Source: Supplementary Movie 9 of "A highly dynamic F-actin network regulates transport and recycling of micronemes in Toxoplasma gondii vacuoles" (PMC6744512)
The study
The authors film Toxoplasma gondii tachyzoites growing in parasitophorous vacuoles (PVs) inside human foreskin fibroblasts, and ask how material of the mother parasite is handled during replication and whether F-actin has a part in it.

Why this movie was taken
It extends work on micronemes to MyoA, a motor associated with the inner membrane complex at the parasite periphery. Live parasites express an F-actin-binding chromobody (Cb-emerald, orange) and an extra copy of MyoA with a SNAP tag (dye-labelled, cyan, outlines parasites). No drug treatment is stated. Live structured illumination microscopy (SIM). Three panels of different vacuoles: A (left), with white arrows added by the authors; B (centre), with enlarged views at its right, actin above and MyoA below; C (right), a vacuole with parasites arranged around a residual body. The panels have different lengths; in the last frame only B remains and the others are black. The printed clock runs from 0 to 03:27.723 (read as min:s) in B. Scale bars 5 µm.

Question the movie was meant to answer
Where is F-actin in and between the parasites, how does it behave over time, and how does MyoA signal behave relative to it?

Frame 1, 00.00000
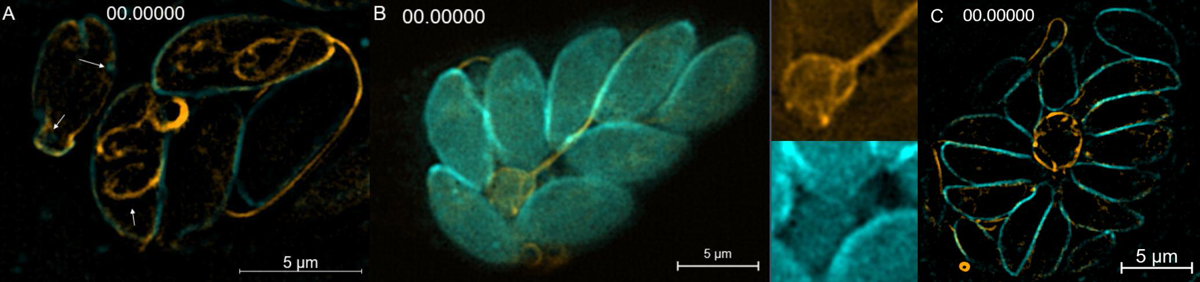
Toxoplasma tachyzoites divide by endodyogeny: two daughters are built inside a mother, whose remaining material is then either reused by the daughters or left in the residual body, the remnant joining the parasites at their basal ends. MyoA works in the glideosome, between plasma membrane and inner membrane complex (IMC), where it drives gliding motility. In other work it joins the IMC only at the last stage of daughter formation (PMC2622761), so it can mark what becomes of the mother's periphery. The chromobody reports where actin filaments form, and the movie can test whether MyoA material moves along them.

The vacuoles seem to be in different states. In the left one, F-actin forms paired loops inside at least two parasites, probably around growing daughters, since F-actin gathers at the elongating daughter IMC in other recordings (PMC5375643), while MyoA mainly marks the mothers' outlines. A separate parasite beside them looks later: MyoA lines a cleft at one end and a cup at the other, as if two daughters were emerging from a shrinking mother, and two of the arrows point to MyoA spots at its flank and base. In the other two vacuoles, parasites turn their basal ends toward a residual body enclosed by F-actin. In the centre vacuole this actin forms a cage with a bright node, and a cable runs from it between parasites toward more distant siblings. MyoA there is strong along parasite borders but only faint and diffuse over the residual body. One frame cannot show transport.

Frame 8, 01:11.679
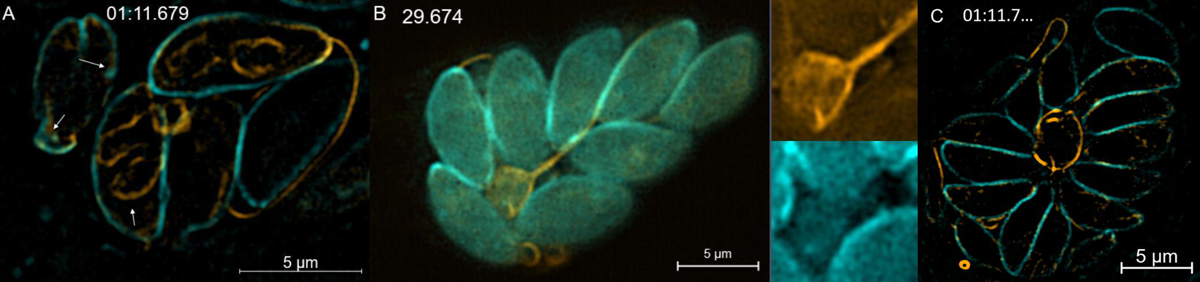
F-actin is being remodelled within seconds, and MyoA material begins to gather at one parasite's edge. In the cleft parasite beside the left vacuole, a MyoA spot builds up on the flank between about 0:30 and 1:11, next to small F-actin patches, where the MyoA outline is interrupted. A mother's periphery being taken apart while daughters emerge would look like this, though one optical section cannot show the whole outline. The other MyoA-marked peripheries stay put.

Around the centre vacuole's residual body, the bright basal node is gone within about 4 s. The strand that split the cage beside the cable then fades or merges into the wall, and by 25–30 s a short new spike stands at the same basal corner. The cable keeps its attachment, so a lasting connection joins a cage whose strands turn over or slide. MyoA forms no packet on the cable; a faint spot, barely above the diffuse signal, is just appearing near the basal spike at 30 s.

Over 71 s, the left vacuole's thick actin crescent between parasites thins, while the loops inside the parasites bend but persist. In the right vacuole, ring actin dims and recovers together with the rest of that vacuole's actin, which suggests focus or exposure more than disassembly; by 1:11 fine strands have given way to a few thick arcs.

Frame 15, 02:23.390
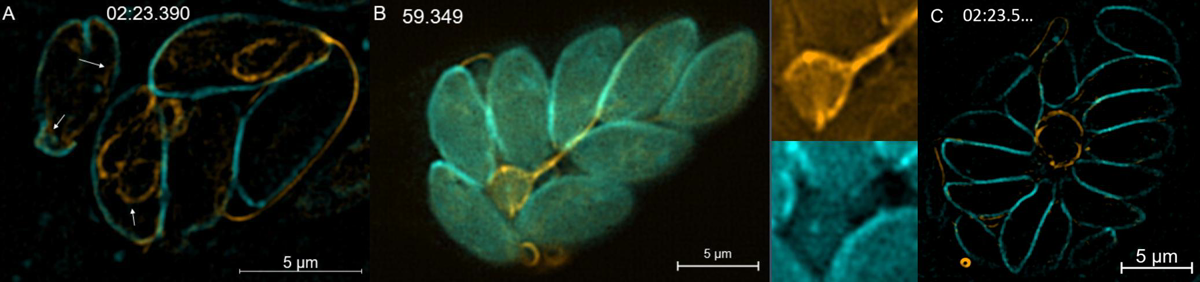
MyoA material is now moving in two places while the actin around it rearranges. In the cleft parasite beside the left vacuole, the MyoA spot pulls inward from the flank at about 1:22–1:32, is free in the cytoplasm about 0.5 µm away by 1:42, and then stays nearly in place. It looks like a vesicle or fragment leaving the periphery. In the centre vacuole, a MyoA spot near the basal spike becomes distinct by about 47 s and travels roughly 0.9 µm through the residual body by 59 s, about 30 nm/s since it first appeared. It crosses the interior of the actin cage rather than following one visible bundle, so a motor on fine filaments, or a mesh that carries it, could both explain the motion.

The cage changes around it: F-actin gathers into a bright node on the wall away from the basal corner by about 42 s, the spike shortens, and the neighbouring wall becomes beaded and partly separates by 51–55 s. The cable remains anchored.

In the right vacuole, two thick actin arcs turn the same way around the residual body, counter-clockwise by about 35° and 55° in 72 s, so bundles slide along its rim as the ring grows thinner and dimmer. Actin falls across that vacuole, so bleaching may contribute to the dimming. In the left vacuole, one internal loop closes toward a ring and another fades, as the actin around the probable daughters reshapes.

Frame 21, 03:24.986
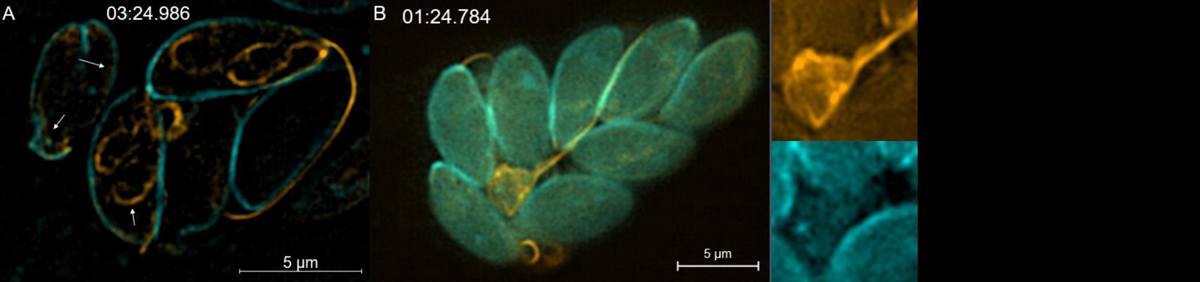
The residual body's MyoA spot reverses its course while F-actin inside the left vacuole's parasites reorganises. In the centre vacuole the spot moves about 0.4 µm further from the base by 1:08, then turns and shifts about 0.5 µm sideways and back by 1:24, toward the cage's side. It is visible in every frame, so this is one object that changes direction, as in a network of mixed filament polarity or a moving mesh. The separated piece of the cable-facing wall meanwhile gathers closer to the cable, strands cross the interior, and the cable stays attached.

In the left vacuole, over about 60 s, one nested loop in the upper parasite gives way to strands extending along the cell, which resolve into two separate loops; the lower parasite also regains two loops. This paired pattern fits actin around two daughters growing in one mother. The loop I described as fading was therefore probably remodelled or out of focus, not lost. Actin between these parasites thickens again into a crescent. In the cleft parasite, the freed MyoA spot stays in the cytoplasm with little net movement.

The right vacuole's ring dims and then brightens within 20 s before that recording ends, but faint actin elsewhere in the vacuole does the same while MyoA does not, so focus or exposure explains it better than turnover.

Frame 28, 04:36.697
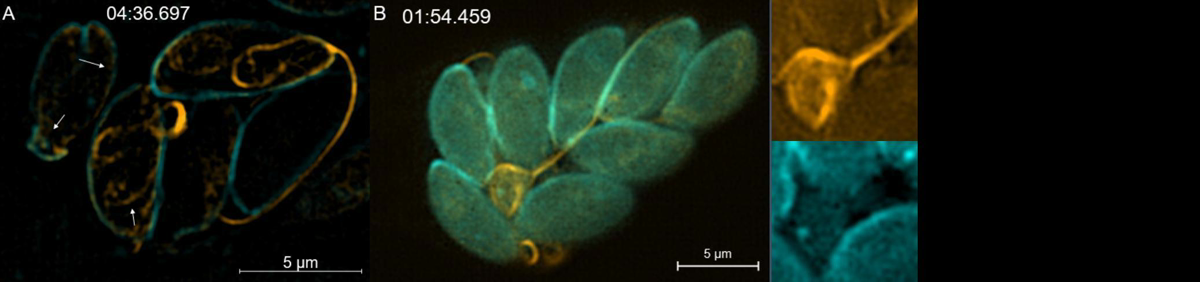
The cable and residual-body cage in the centre vacuole are rebuilding their junction, so this connection is less fixed than my earlier notes implied. Over about 30 s, the cable's broad connection to the cage's side wall thins; it is weakest at 1:50, when F-actin in the gap is only faintly above background. At 1:54 a narrow strand joins the cable to an actin arc across the cage, where the earlier wall node has spread out, while the cage narrows away from the cable. Filament rebundling or sliding, perhaps with myosin-generated tension, could do this; out-of-plane movement may contribute.

The MyoA spot in the residual body has halted. It is at its clearest and stays within about 0.25 µm near the cage's side in every frame, even as the junction is rebuilt, so it is held there rather than drifting freely.

In the cleft parasite beside the left vacuole, the freed MyoA spot steps about 0.5 µm toward the basal end by 3:45 and then rests. In the left vacuole, over about 72 s, the actin crescent between parasites becomes brighter and more compact, mostly in the last 20 s. The upper parasite keeps two loops, one now strong and closed, whereas the lower parasite's loops break into irregular strands, so its daughter-like pattern is less clear. MyoA-marked peripheries stay put.

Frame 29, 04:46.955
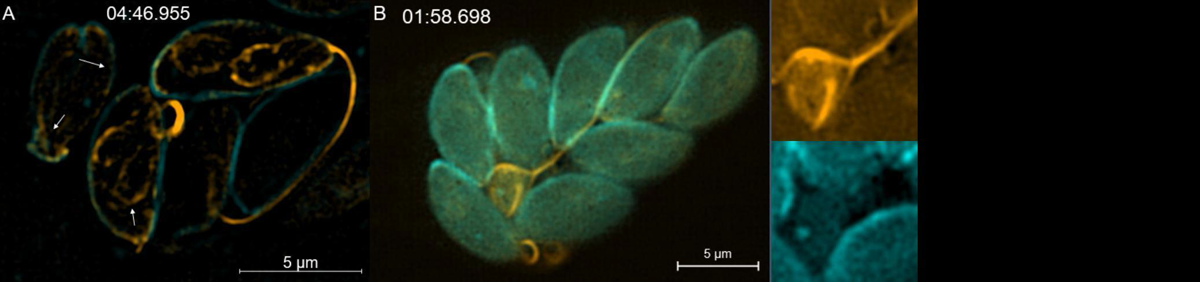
The residual-body cage in the centre vacuole is strengthening its new junction with the cable. Within about 4 s, the cable continues as a thicker F-actin bundle along the cage edge facing the siblings, while the cage's rounded outline becomes more triangular and a bright strand runs down inside it. Filaments sliding together under tension could explain this speed, though a small focus change could too. The thin link in my last note was therefore probably a passing stage of rebuilding, not a connection being lost.

In the left vacuole, over about 10 s, the bright crescent between parasites holds its shape, so this actin is more stable than the filaments inside the cells. The upper parasite keeps both loops, but their strands become uneven, with a bright spot on one. The lower parasite's strands rearrange without clearly restoring paired loops.

MyoA peripheries stay put, and no MyoA movement along actin is visible.

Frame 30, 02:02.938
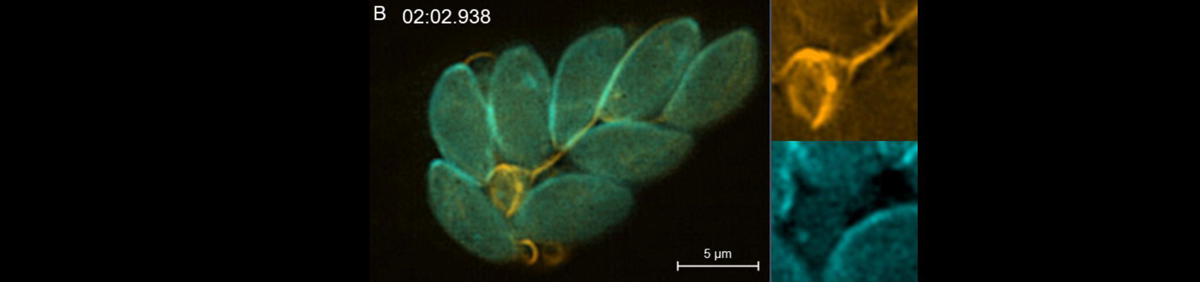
The residual-body F-actin in the centre vacuole reshapes again within about 4 s while the cable to the siblings stays joined to it. The triangular cage becomes a narrower, more closed loop. The bright strand that ran down its interior is now less distinct from the wall, and actin is concentrated in a small node on the side facing the cable and at the basal tip. Filaments sliding and rebundling, perhaps pulled by a myosin, would fit this speed better than building a whole new cage, but a slight focus change could contribute.

My last note read the triangular shape as a strengthening junction; it now looks more like one passing configuration of a junction that is still being remodelled.

MyoA remains at the parasite peripheries. The separate MyoA spot inside the residual body is still present, a little dimmer and about 0.2 µm nearer the base, a shift too small to call transport. The other two recordings have ended, so the fate of the probable daughters, and of the MyoA spot freed inside the cleft parasite, cannot be followed further.

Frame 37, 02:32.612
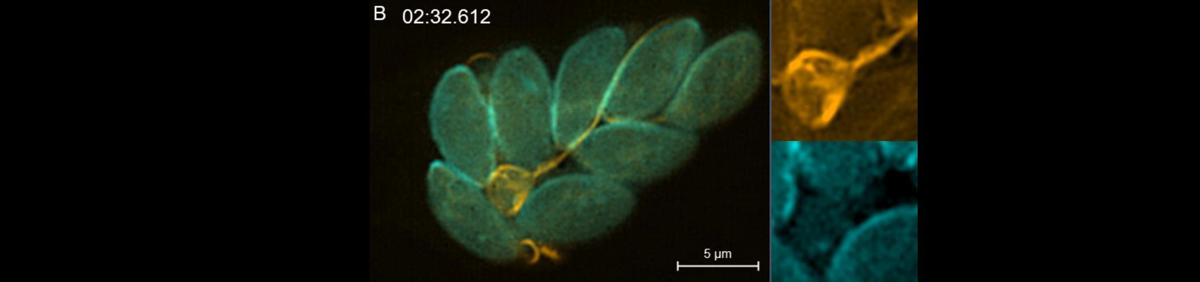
The MyoA spot in the centre vacuole's residual body starts to move again as the cage opens out. After holding near the cage's side, it crosses about 0.9 µm between 2:15 and 2:32, roughly 50 nm/s, to the thick basal F-actin bundle on the side facing the cable, and dims by about half as it arrives. This is directed movement toward dense actin; a motor could drive it, or actin that is itself rearranging could carry it, and the dimming could be loss of focus.

The F-actin meanwhile adds a second strand between the cable and the cage. Until about 2:11 the node on the cable-facing wall grows. By 2:15 a thin outer strand runs from the cable junction to the basal part of the cage, leaving the old wall as an internal strut. From 2:24 the node spreads out and the strut loses definition, while actin thickens along the basal side. By 2:32 the cage is broad and rounded, crossed by fine strands. Filaments unbundling at the node and rejoining along the outer strand would explain this, though new polymerisation or filaments entering focus could contribute. The triangular outline recurs on the way, which suggests reversible remodelling rather than stepwise contraction. The cable stays attached and looks partly split by the end, consistent with a bundle of several filaments.

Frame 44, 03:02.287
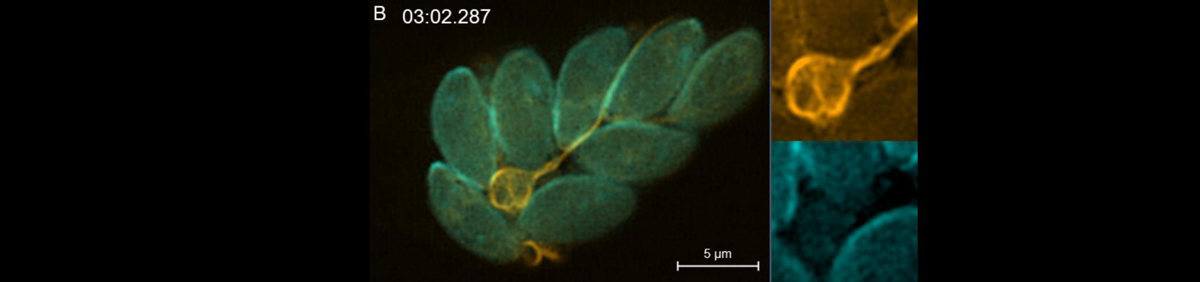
The residual-body F-actin goes from a mesh of fine crossing strands to a few thick bundles, and the cage becomes rounder. At about 2:37–2:41 the thick basal bundle facing the cable splits into a narrow loop, while a small ring opens inside the cage. By 2:50 most crossing strands are gone, the wall away from the cable has thickened, and the basal bundle has shrunk into a compact node beside a short spike. From 2:54 one short internal strand lengthens toward the base, reaching it by about 3:02 and dividing the cage in two, as the node spreads back along the wall. Loss of fine strands while the wall thickens suggests that filaments are zippering into bundles; the strand's growth could be polymerisation, sliding or a filament tilting into focus. The cable stays attached even while the neighbouring side wall dims and returns, and by 3:02 it shows two strands beside the cage.

The residual body's MyoA spot lingers faintly beside the basal bundle and is lost by about 2:54. A second, faint MyoA spot then appears next to the cable and moves about 0.3 µm toward the residual body by 3:02. It may come from a neighbouring parasite, whose edge carried a bright MyoA bump there at 2:41–2:45, but that separation is not clearly seen.

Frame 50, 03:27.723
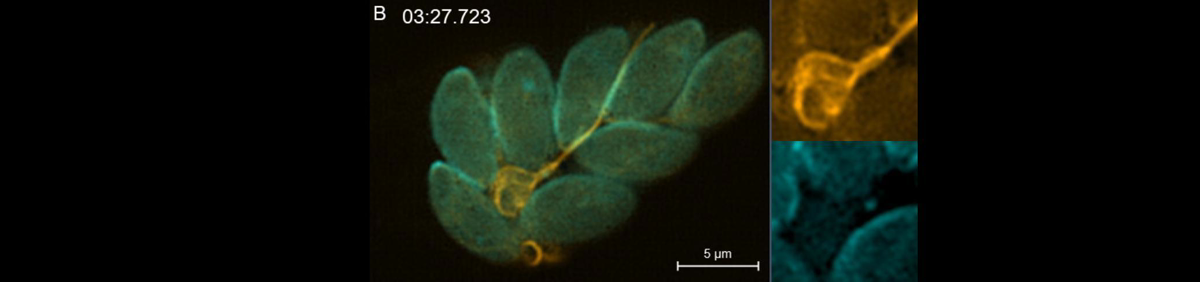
A MyoA spot travels toward the residual body beside the actin cable. Followed in every frame, it moves about 1 µm between 3:02 and 3:19, roughly 60 nm/s, within about 0.2 µm of the cable's brightest line, then brightens and pauses on the cable until 3:27. This fits MyoA-bearing material carried along F-actin between siblings and residual body; which motor pulls it, or whether the moving cable carries it, cannot be told.

The cable itself changes shape. Its far end, which curved around the tip of a sibling, lifts away, straightens and draws back about 1 µm between 3:06 and 3:27, as a bundle under tension would after losing its hold. At the residual body the cable stays attached and remains split into strands.

The cage reorganises into a smaller inner loop, which then opens. The dividing strand bows toward the cable between about 3:02 and 3:10 and forms a closed loop with the far wall by 3:15, while actin at its base condenses into a node. By 3:23 a short bar joins node and loop, and by 3:27 the loop has a gap at its base. Strand bending followed by local severing or unbundling would explain this, though tilting out of focus could contribute. A separate actin hook at the vacuole's edge loses its tail and becomes ring-like, so remodelling is not confined to the cage.

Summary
Tachyzoites divide by building two daughters inside a mother, and leftover mother material is reused or left in the residual body at the parasites' basal ends. Here, F-actin inside some parasites of the left vacuole forms paired loops, probably around daughters, which rearrange over nearly 5 min (left clock); a crescent of actin between these parasites thins by 1:11 and later rebuilds. In a neighbouring parasite with a MyoA-lined cleft, a MyoA spot gathers at the flank, comes free by 1:42 and later steps toward the base. In the centre vacuole (centre clock), an F-actin cage around the residual body changes shape within seconds: a wall node by 0:42, a triangle at 1:58, a broad mesh at 2:32, thick bundles by 3:02, an open inner loop at 3:27. A cable toward siblings keeps its cage connection, faintest at 1:50, and its far end draws back about 1 µm after 3:06. MyoA spots move through the residual body and beside the cable. In the right vacuole, actin arcs turn around the residual body in one direction.

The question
The movie largely answers it. F-actin lies in loops inside parasites and a crescent between them (left), around residual bodies (centre, right) and in a cable between siblings (centre), and it bundles, slides and turns over within seconds. Most MyoA stays on the parasite borders and forms no matching cage or cable, but three discrete MyoA spots move. One leaves the flank of a parasite (left, 1:22–1:42). One crosses the residual body in stages: about 1.2 µm from 0:30 to 1:08, back and sideways, a halt near the cage's side, then 0.9 µm to the basal bundle (2:15–2:32). One moves about 1.3 µm toward the residual body close to the cable (2:54–3:19). Movement with F-actin is therefore visible; uptake of mother MyoA by daughters is not. No drug is used here, so dependence on F-actin is untested in this movie. In other work, vesicles carrying an IMC protein move along these filaments and are slowed by cytochalasin D (PMC5375643).

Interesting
First, the spot beside the cable moves at roughly 50–60 nm/s and then pauses. I am confident of the movement, less so of its driver: a myosin, or a cable that itself slides. MyoI lies in the residual body and MyoJ at the basal pole (PMC5477499); removing each, with faster two-channel imaging, would test it.

Second, MyoA comes free from the flank of a parasite that seems to have daughters emerging. This could be a piece of the mother's periphery being reclaimed. Confidence is moderate, because a single section hides the rest of the outline. Photoconverting the mother's MyoA and adding an IMC marker would show whether it reaches daughters.

Third, the cage alternates between mesh, bundles and loops, the right vacuole's arcs turn one way, and the cable's far end straightens as it draws back. This suggests a network under tension with sliding bundles. Confidence is moderate, since focus shifts could contribute. Cutting the cable with a laser, or removing the residual-body formin FRM3 (PMC6372287), would test it.

